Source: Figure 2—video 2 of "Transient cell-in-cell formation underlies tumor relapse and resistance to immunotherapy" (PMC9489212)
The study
The authors treat mice bearing B16F10 mouse melanoma tumours with T-cell-based immunotherapy, recover the tumour cells that survive, and examine their organisation and behaviour.

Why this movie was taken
It follows surviving tumour cells after they are sorted from treated tumours and put in culture. Mice had been injected with a mix of B16F10 cells carrying H2B-GFP (green nuclei) or H2B-tdTomato (red, shown orange), so nuclei from the two starting populations can be told apart. In the related figure panel the treatment was anti-CD40, TNFα and an anti-TRP1 antibody; the caption says only immunotherapy. One panel: transmitted light with both fluorescence channels overlaid, probably from the IncuCyte live-cell imager used for such cultures. The printed clock runs from 0d 0h 0m to 2d 18h 40m in the last usable frame; the interval is not stated. Field 0.42 x 0.36 mm; scale bar 200 µm. The paper does not say whether T cells or other cells are present, so unlabelled objects are unidentified.

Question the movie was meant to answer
How do the shape, arrangement and nuclear colours of the sorted cells behave over time in culture?

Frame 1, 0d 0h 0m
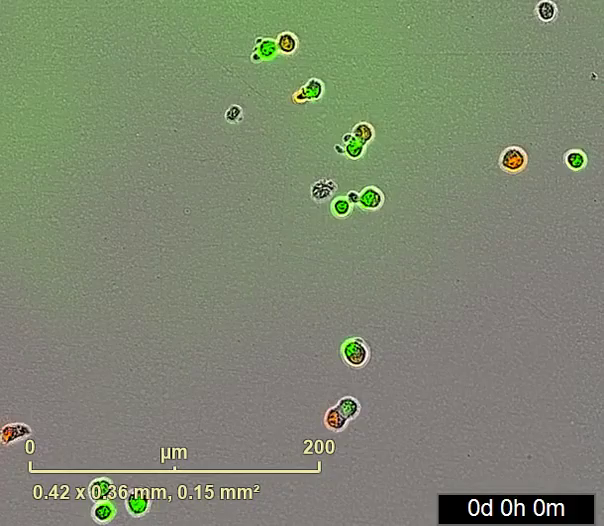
These are B16F10 melanoma cells that survived immunotherapy in a mouse, and they have just been taken out of that immune pressure and put into culture. Each founding population carries a fluorescent histone, H2B-GFP or H2B-tdTomato. Because H2B is built into chromatin and inherited through division, each reporter marks the nucleus and its lineage. Two reporters in one cell body would therefore point to fusion, engulfment of one cell by another, or simple overlap. In ordinary culture, B16F10 cells attach, spread through integrin adhesions and actin-driven protrusion, migrate and divide within about a day. The experiment asks whether the survivors return to that behaviour, and whether any joined arrangement persists or comes apart.

For now the cells have not spread: nearly all are round, phase-bright bodies roughly 12–18 µm across, as expected soon after dissociation and sorting. Many are not single. Several GFP cells press against tdTomato cells, and others form GFP-only groups, so contact occurs both between and within lineages. One rounded cell below the centre holds GFP beside a darker interior, possibly a nested or overlapping partner, but this image cannot settle it. The small dark bodies on some clusters may be blebs or dying fragments, and the few unlabelled granular cells remain unidentified.

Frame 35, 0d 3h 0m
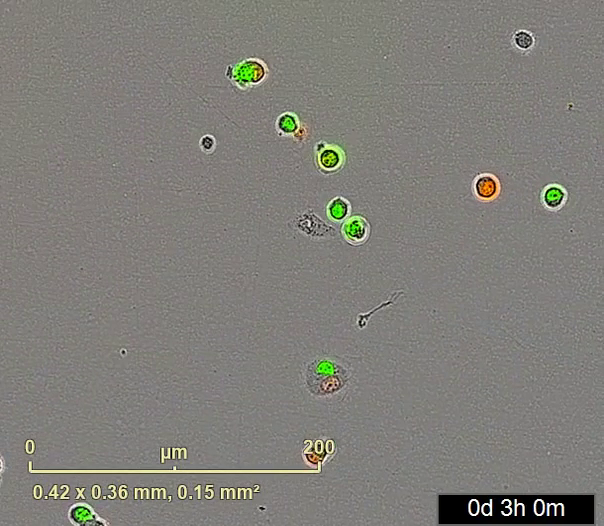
The survivors are starting to attach, but several GFP–tdTomato pairs tighten contact rather than separating. The upper two mixed pairs go from touching spheres to compact bodies within about an hour. By 3 h one of them looks like a single sphere, with tdTomato overlapping the GFP signal. Strong cell–cell adhesion and actomyosin tension probably drive this, though one cell may be entering another, and a change in viewing angle could also contribute.

The double-labelled cell below the centre flattens between 2 h and 2 h 20 min to about 30 µm across, as integrin adhesion would allow. It now shows GFP and tdTomato nuclei side by side within one apparent outline, which makes chance overlap less likely but does not separate fusion from nesting or tight apposition.

A small tdTomato body beside a GFP cell turns granular and faint, probably dying. An unlabelled cell spreads. The dark bodies on the clusters keep changing shape and position, so blebs or small motile cells now seem likelier than inert fragments.

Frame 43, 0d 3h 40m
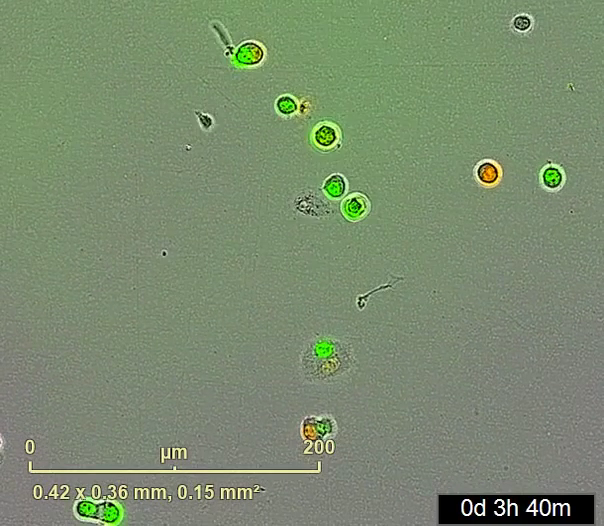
The survivors keep their joined arrangements while attachment proceeds slowly. The flat double-labelled cell widens from about 30 to 38 µm, probably by integrin-anchored lamellar spreading, yet its GFP and tdTomato nuclei stay side by side within one thin outline. Sharing one spreading margin weakens simple overlap further, though fusion, nesting and tight apposition remain open. The uppermost mixed pair rounds into one smooth ovoid, and the double-labelled sphere below it stays intact. A raised GFP-channel background at 3 h 40 min makes new GFP in tdTomato or unlabelled bodies unreliable.

One GFP cell pushes out a clear lobe by 3 h 20 min and largely withdraws it by 3 h 40 min, as a pressure-driven bleb would when cortical actomyosin re-forms.

The unlabelled body on the uppermost pair extends to a rod of about 23 µm, and a separate small round one becomes teardrop-shaped. This favours motile cells over blebs for at least some of these bodies, possibly leukocytes carried through sorting, but their identity is unproven.

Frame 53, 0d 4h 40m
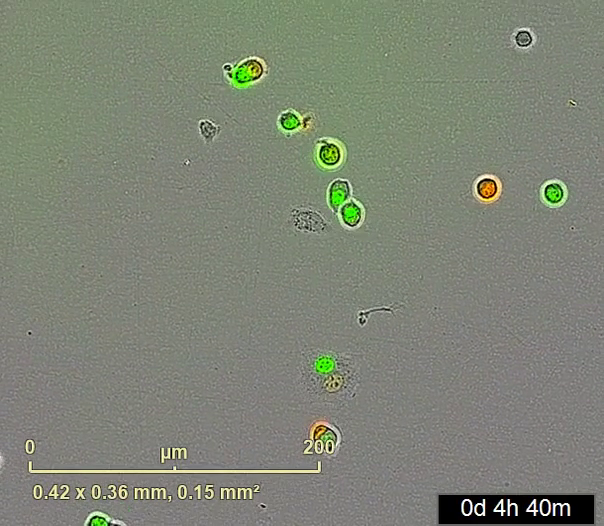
The survivors keep drawing mixed partners together rather than dispersing. In the lowest mixed pair, the tdTomato and GFP cells go from side by side to a compact ovoid with one apparent outer margin by 4 h 40 min, tdTomato capping GFP. Adhesion with actomyosin contraction could do this, as could engulfment; the scale label hides part of the boundary. Meanwhile, the flat double-labelled cell spreads little further, but its GFP and fainter tdTomato nuclei remain distinct and adjacent. Their reporters have not visibly mixed, which still fits separate nuclei in one fused cell as well as two close cells.

In the GFP-only pair, the upper cell elongates. The lower one still shows the rounded inner outline that has been visible within it since about 2 h 20 min; it persists to 4 h 20 min and is gone by 4 h 40 min. An inner cell held for only about two hours, a vacuole or an overlying cell could explain it, but not a stable nested partner.

The unlabelled rod on the uppermost pair retracts by 4 h, while the separate teardrop-shaped body flattens. Both reversals of shape suggest active cytoskeletons, without revealing cell identity.

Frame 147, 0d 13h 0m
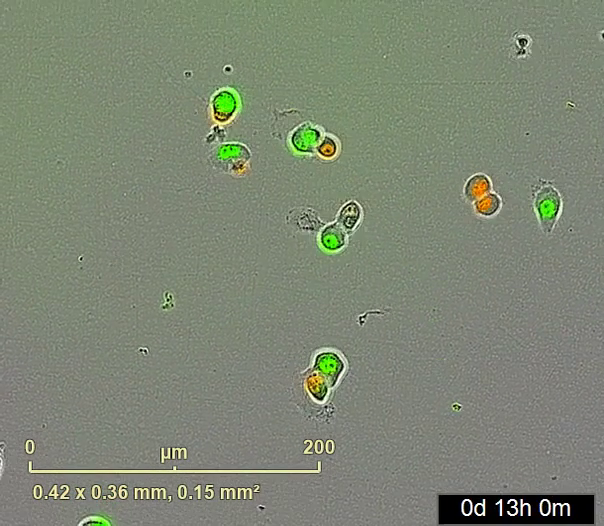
The survivors now resume ordinary adherent life, though their joined state proves changeable. The isolated tdTomato cell spreads by 7 h 20 min, rounds up at 12 h 20 min, pinches at 12 h 40 min and is two touching cells at 13 h. This is a division: chromatin-bound H2B-tdTomato passes to both daughters. The isolated GFP cell also attaches and extends.

The compact double-labelled sphere opens between 9 h 40 min and 10 h, when a round tdTomato cell comes out still attached to its GFP partner. That pair was therefore nested or overlapping rather than fused. By 12 h 20 min two GFP bodies lie beside the tdTomato cell, probably after another division. The uppermost pair stays together, its tdTomato now a crescent beneath GFP, as an engulfing cell's displaced nucleus might look. The GFP cell next to it spreads by 8 h 40 min, with remains of the dead tdTomato body over or beside its nucleus.

In the lowest pair, the tdTomato cell becomes a spindle at 6 h 40 min to 7 h around a round, rimmed GFP body, much like a host with an inner cell. The pair then moves onto the flat double-labelled cell, and all contract into one cluster by 11 h 20 min. In the former GFP-only pair, one cell turns granular and loses most GFP by 8 h 40 min, probably dying.

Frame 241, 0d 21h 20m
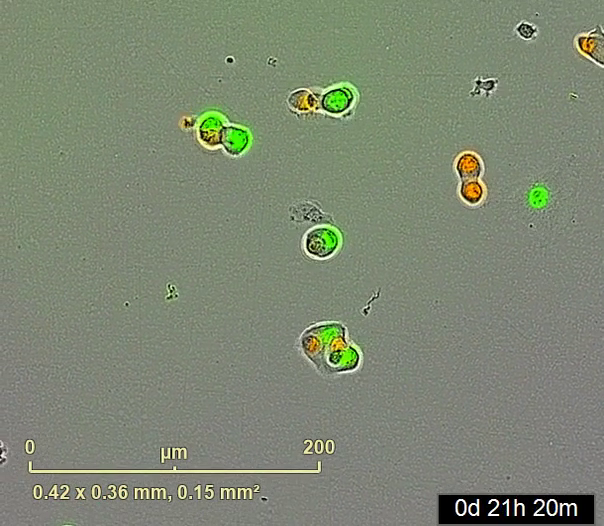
The survivors keep rebuilding cell-in-cell arrangements, and some divide within them. In the middle, the GFP cell appears to take in its granular, largely unlabelled neighbour: the two share a smooth outline by 17 h, the neighbour narrows to a lobe by 18 h 20 min, and by 20 h it lies beside the GFP nucleus in one sphere about 25 µm across. This slow enclosure resembles phagocytosis of a dying cell or entosis, though overlap is not excluded.

In the top-centre group, the tdTomato partner pinches at 20 h 40 min and is two bodies at 21 h, a probable division. In the lowest cluster, one tdTomato signal stretches through a neck and splits by 16 h 40 min, and the bright GFP signal becomes two similar masses by 21 h 20 min. Those pairs of nuclei thus probably come from division, while the original dim GFP partner remains a small body pressed against tdTomato.

Elsewhere nesting looks reversible. The uppermost pair joins the neighbouring GFP cell by 15 h 40 min; its tdTomato partner sits at the cluster's edge at 17–18 h, then overlaps GFP again by 20 h, which weakens a fixed displaced nucleus. The tdTomato daughters remain joined, through adhesion or incomplete abscission. The isolated GFP cell flattens until its margin almost disappears, so free survivors can still spread normally.

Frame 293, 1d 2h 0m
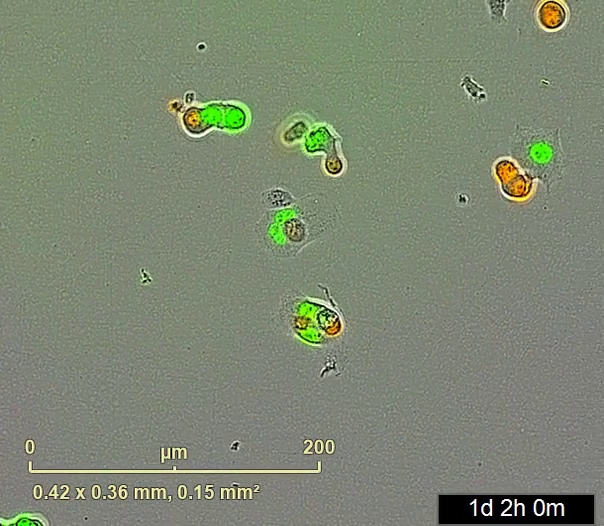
The GFP cell that enclosed its granular neighbour now behaves like a living host, and probably divides without separating. Its GFP is one mass at 22 h and two similar masses with a cleft between them at 23 h; by 23 h 20 min one outline covers both, as a cleavage furrow that regresses would leave a binucleate host. The inclusion bulges aside at 22 h 20 min, so it was not yet securely enclosed. It then stays a discrete sphere about 15 µm across while the host re-spreads by 1 d 2 h with a broad, thin lamella. The GFP lobes curve around it, as outer-cell nuclei do around an entotic vacuole in other cells [PMC10907354]; no clear shrinkage suggests slow digestion, if any.

Elsewhere, joining remains fluid. The lowest cluster contracts into one sphere by 22 h, then reopens by 1 d 1 h 20 min with two GFP nuclei and a granular compartment capped by a tdTomato crescent, possibly its dim GFP partner inside a tdTomato cell. The three-cell group lines up with three distinct nuclei, arguing against fusion there. The tdTomato daughters spread against the flat GFP cell, then round up without entering it, so contact alone does not cause nesting.

In the top-centre group, GFP breaks into lobes by 1 d 0 h 20 min beside two small, round tdTomato cells, through blebbing, abnormal division or death.

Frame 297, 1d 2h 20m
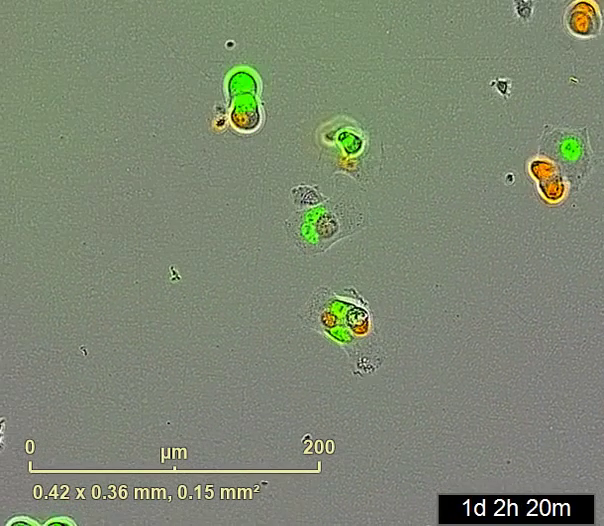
The survivors still hold together more strongly than they grip the dish. After allowing for a jump of the whole field, the upper three-cell group pivots about a quarter turn in 20 min yet keeps its tdTomato–GFP–GFP order, so cell–cell adhesion probably outcompetes its weak integrin anchorage. The tdTomato and middle GFP signals meet at a sharp border, again without mixing.

The top-centre group stays active: its GFP cell goes from lobed to compact and smooth, and one tdTomato cell's stalk shortens into a fainter, flatter patch with a thin margin nearby, probably spreading. The second tdTomato body stays out of focus above it. Reversible blebbing and protrusion now seem likelier than death.

The round tdTomato cell at the upper edge now shows two tdTomato masses within one outline. Division is plausible, but a second cell rotating into view is possible.

The flat GFP host keeps its inclusion unchanged, and the lowest cluster's nuclei stay distinct while its margin spreads slightly.

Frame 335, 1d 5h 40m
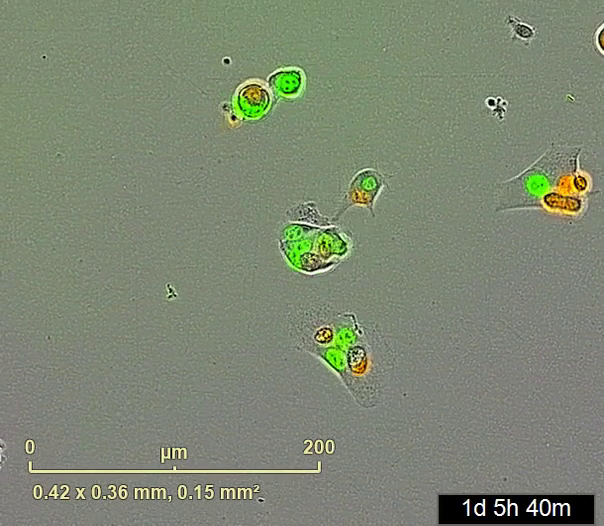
The survivors gather into larger mixed clusters, now by recruiting cells into groups that were already attached. The top-centre group moves beside the flat GFP host and by 4 h parts into a tdTomato–GFP–GFP chain and a separate GFP–tdTomato pair, a number of cells that fits its earlier divisions. The chain touches the host by 4 h 20 min, folds over it by 5 h and shares one smooth outline about 48 µm across by 5 h 40 min. The host's lamella retracts as its granular inclusion persists, so adhesion plus actomyosin contraction probably compacts them. Host and chain GFP nuclei are still separate at 5 h 20 min.

The GFP–tdTomato pair opens side by side, then attaches with spiky protrusions by 5 h 40 min; two distinct nuclei in one apparent outline leave fusion or nesting open. In the upper group, a small GFP ball stands outside the mixed sphere at 3 h 20 min and rejoins it by 4 h. Its tdTomato then sits again within a GFP crescent, so nesting recurs.

The tdTomato daughters now move onto the flat GFP cell and, between about 3 h 20 min and 5 h, become four bodies, one pair dumbbell-shaped. A second round of division about 15 h after the first explains this best. The lowest cluster spreads further, keeping two nuclei of each reporter.

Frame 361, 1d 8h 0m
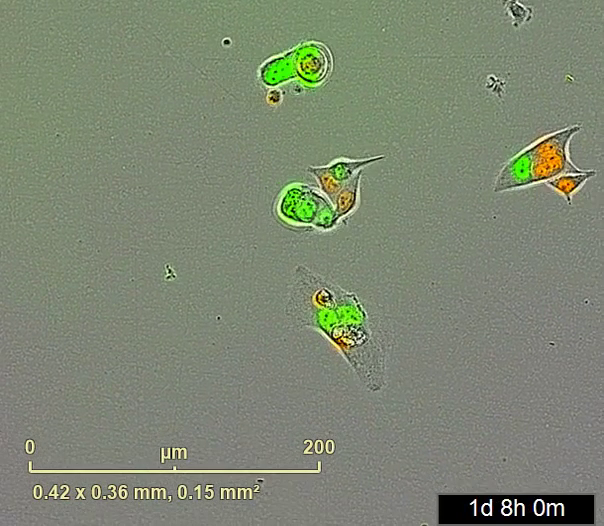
The mixed clusters loosen as some tdTomato cells emerge alive and grip the dish. In the middle cluster, a rounded tdTomato cell bulges out at 6 h, then flattens and extends spikes by 7 h. It had probably been pressed against or nested among its neighbours, and its release shows their shared outline was not permanent fusion. The GFP cells stay compact, but the granular inclusion is no longer distinct. The neighbouring GFP–tdTomato pair sends out a long protrusion and docks beside the released cell by 8 h, so two tdTomato cells and one small GFP nucleus now lie next to the main GFP mass.

On the flat GFP cell, the second round of division finishes. Two tdTomato nuclei lie flat beside the GFP nucleus by 6 h 40 min, and the dumbbell separates into two rounded cells by 7 h. Three tdTomato nuclei then share a spindle-shaped outline with GFP, leaving one spiky cell beside it.

The upper sphere still encloses tdTomato, now bordered by a sharp double rim, as a vacuole would look. In the lowest cluster, tdTomato bodies look granular while GFP nuclei stay smooth, perhaps inner cells degenerating. The GFP nuclei also carry a weak tdTomato-range signal; glare from these neighbours could give it, so histone sharing is not established.

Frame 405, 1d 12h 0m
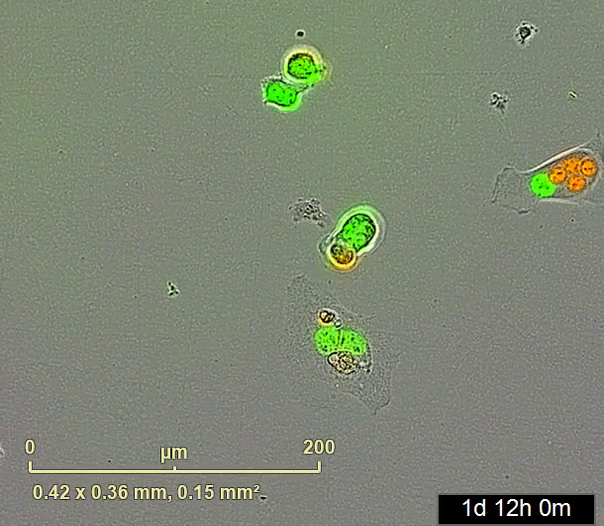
The mixed clusters draw their released cells back in, and the pair of lineages beside the flat GFP cell now looks the most like cells within a cell. There the spiky tdTomato cell joins the others by 9 h 20 min and the group contracts to an ovoid near 10 h 20 min. By 12 h it re-spreads as one broad lamella containing a GFP nucleus and four tdTomato bodies about 13 µm across, each separately rimmed. A spread GFP host carrying intact tdTomato cells would look this way, though cells lying on top remain possible.

In the middle, the two spread tdTomato cells retract by 8 h 40 min, so their release was temporary. Their small GFP partner rounds into a rimmed ball about 11 µm across at 8 h 20 min and lies between the two tdTomato signals at 9 h 20 min. From about 10 h 20 min a rimmed compartment sits within the tdTomato signal, so a tdTomato cell has probably enclosed it. The unlabelled granular cell that has lain nearby since the first hours stays outside.

In the lowest cluster, clear compartments around tdTomato appear near 10 h and then close, and its tdTomato dims while both GFP nuclei stay smooth. This strengthens degeneration, perhaps digestion, of inner cells. The upper tdTomato partner shifts from crescent-bordered to nearly hidden beneath GFP.

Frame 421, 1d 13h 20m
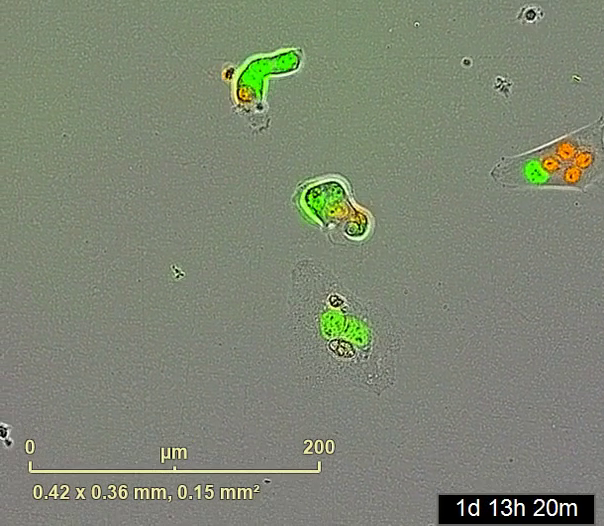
The survivors show two fates for an inner partner. In the lowest cluster, the two granular bodies beside the smooth GFP nuclei lose their last clear tdTomato and become sharp-edged, colourless remnants. The spread cell stays flat and intact, so digestion of dead partners by a living host now looks likelier, though the dead cells could also have leaked their label. The GFP nuclei keep a weak tdTomato-range signal, about 0.37 of their GFP against 0.20–0.24 in the upper and long GFP cells. With the bright neighbours gone, glare explains this less well; shared histone through fusion or uptake could.

In the upper group, the tdTomato partner comes back into view. The two GFP cells fold into one ovoid by 12 h 40 min, then stretch into a bent rod by 13 h 20 min, with a round tdTomato body at its base. The small dark, tdTomato-rimmed body outside is the one that died beside a GFP cell in the first hours and has travelled with the group.

The middle cluster crawls partly over the unlabelled granular cell, while its tdTomato signal stretches against GFP beside the rimmed compartment.

The four tdTomato bodies beside the flat GFP cell persist with little loss of signal. They trace to one founder through two rounds of division, but whether they are four cells or nuclei sharing cytoplasm cannot be told from H2B alone.

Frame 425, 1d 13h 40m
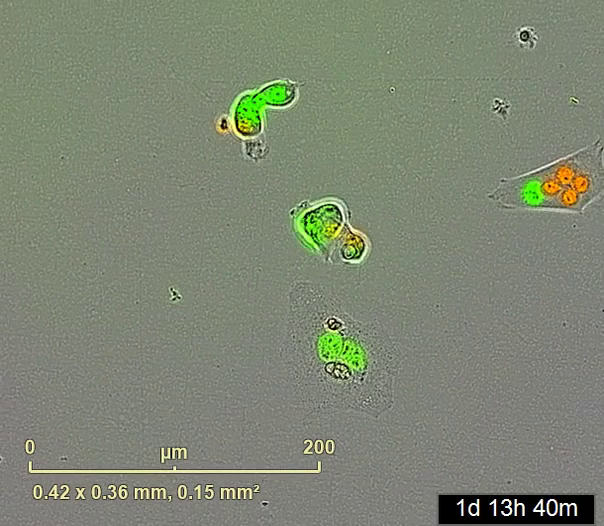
The mixed clusters pull in at the waist without separating, as cortical actomyosin tension would do to cells that still adhere. In the middle cluster, the broad bridge between the GFP body and the tdTomato lobe narrows to a thin neck within 20 min. The tdTomato signal now lies on both sides of it, part overlapping GFP and part beside the rimmed compartment, as expected if one of the two tdTomato cells that joined earlier sits on each side. Release is not established.

In the upper group, the rod pinches at its bend into two GFP lobes, supporting two joined cells rather than one fused body. Its tdTomato partner again overlaps GFP in the rounded base, through renewed nesting or rotation. The dead body outside keeps its tdTomato rim and stays attached.

The lowest cell keeps its colourless remnants and both GFP nuclei unchanged. The four tdTomato bodies beside the flat GFP cell draw slightly closer but stay distinct, without visible reporter mixing.

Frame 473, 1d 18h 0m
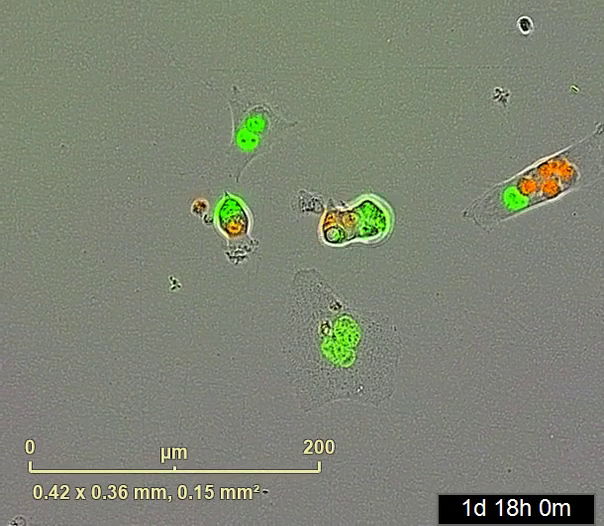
The survivors now release a partner that lives and spreads, while one host reduces its dead contents. In the upper group, the GFP lobe draws out on a thin neck by 15 h 40 min, flattens by 16 h 20 min and is clear of the mixed body by 17 h 20 min, trailing a thin tail. Integrin adhesion plus crawling probably outpulled cell–cell adhesion. It carries two touching GFP nuclei, one inside a rim that shows from about 16 h, so it may have left with a nested partner; a binucleate cell or two close cells remain possible. The tdTomato partner stays with the remaining GFP in one ovoid, and a small unlabelled body at its base changes between rod and oval, like a motile cell.

In the spread lowest cell, the larger remnant shrinks from about 17 to 8 µm and the upper one fades, strengthening digestion, probably lysosomal.

The middle cluster's neck re-broadens by 15 h, so that pinch was not release, and by 18 h two tdTomato signals are visible in it. Its rimmed compartment, which carries some GFP signal, twice buds outward and is drawn back. Beside it, the flat GFP cell elongates with its tdTomato bodies distinct, still without reporter mixing.

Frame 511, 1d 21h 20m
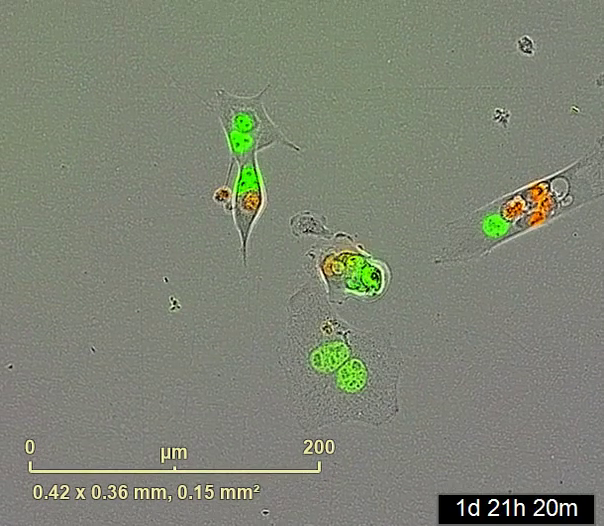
The cell-in-cell groups now grip the dish better, while the inner tdTomato bodies of one group begin to look unwell. In the upper group, the mixed body extends a tail beside the small unlabelled body at its lower end, which is gone by 19 h 40 min. It then reaches upward and touches the released GFP cell by about 19 h 40 min to 20 h. By 21 h 20 min it is a spindle with a trailing tail, so the earlier release did not end contact. Its GFP and tdTomato signals remain separate, compatible with a spread host carrying a rimmed partner or with two nuclei in one cell.

Beside the long GFP cell's smooth nucleus, the tdTomato bodies become mottled and a clear vacuole about 14 µm wide opens by 20 h 40 min. The lowest group looked similar before losing its tdTomato, so degradation may be starting, though fluid uptake could make the vacuole.

The lowest cell's remnants dwindle further, and its two large GFP nuclei separate clearly, with no sign of mitosis. The middle cluster, still with two tdTomato signals, pivots and then spreads a lamella toward that cell.

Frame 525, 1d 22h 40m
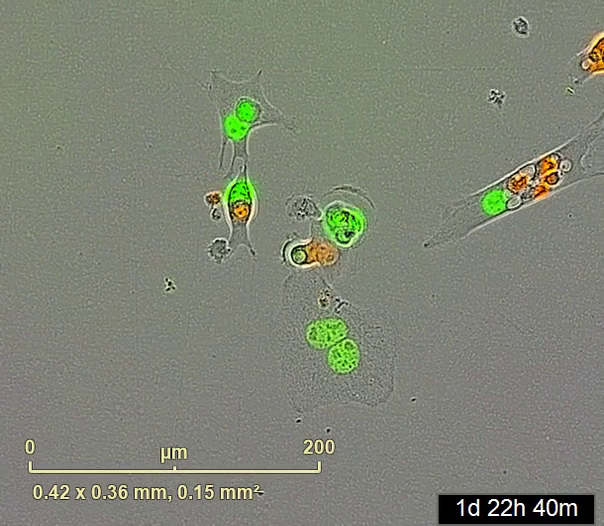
The middle cluster now comes apart by lineage. Its tdTomato and GFP signals still overlap at 21 h 40 min, meet side by side by 22 h, and sit in two bodies touching only at a corner by 22 h 40 min. The GFP mass rounds up inside a thin fan-like lamella, so its own traction probably helps the split. The two tdTomato cells leave close together with the rimmed compartment. It still holds faint GFP and traces back to the small GFP partner that rounded up between them, so this lineage has probably taken in a GFP cell. Dark lumps within the GFP body could be vacuoles or ingested debris.

The long GFP cell's large clear vacuole is gone by 22 h, while another opens beside its smooth nucleus. The nearest tdTomato body is mottled, with clear space between it and a surrounding rim, as a shrinking vacuole-held cell would look. That favours engulfed cells over shared-cytoplasm nuclei, though its label persists.

The upper mixed body shortens, thinning its link to the released GFP cell. A granular body, shed or newly arrived, now lies beside its tail. The lowest cell is unchanged, and another tdTomato cell enters the field.

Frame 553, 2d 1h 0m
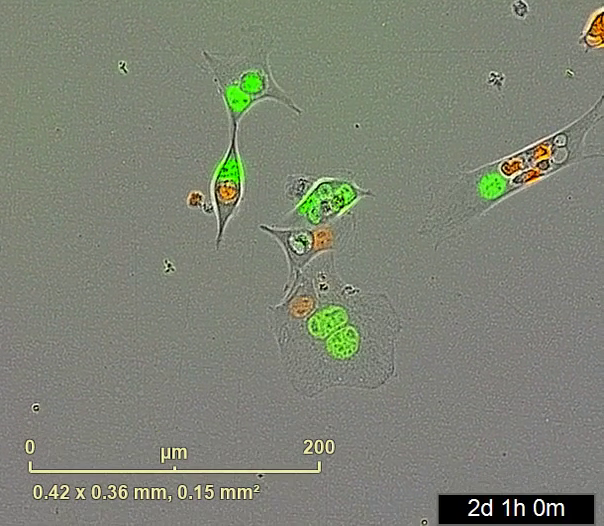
The middle group's two tdTomato partners prove to be living, independent cells. Their nuclei are distinct by 1 d 23 h. Over the next 20 min one cell pulls free as a spindle, then crawls to the binucleate GFP cell and lies on or beside its edge by 2 d 1 h. No mitotic figure precedes this, and two tdTomato cells had joined the cluster more than half a day before, so release of stacked cells explains it better than a fresh division.

Its partner keeps the rimmed, GFP-containing compartment and spreads pointed protrusions by 2 d 0 h 20 min. A viable tdTomato cell holding an ingested GFP cell now looks likelier, so engulfment may run both ways between lineages. The neighbouring GFP cell flattens too, its signal lobed around dark inclusions, as vacuoles would indent a nucleus, though several nuclei are possible.

In the long GFP cell, the tdTomato bodies are more shrunken and broken among clear spaces, strengthening degradation. The upper mixed cell stretches into a spindle, its link intact and reporters unmixed.

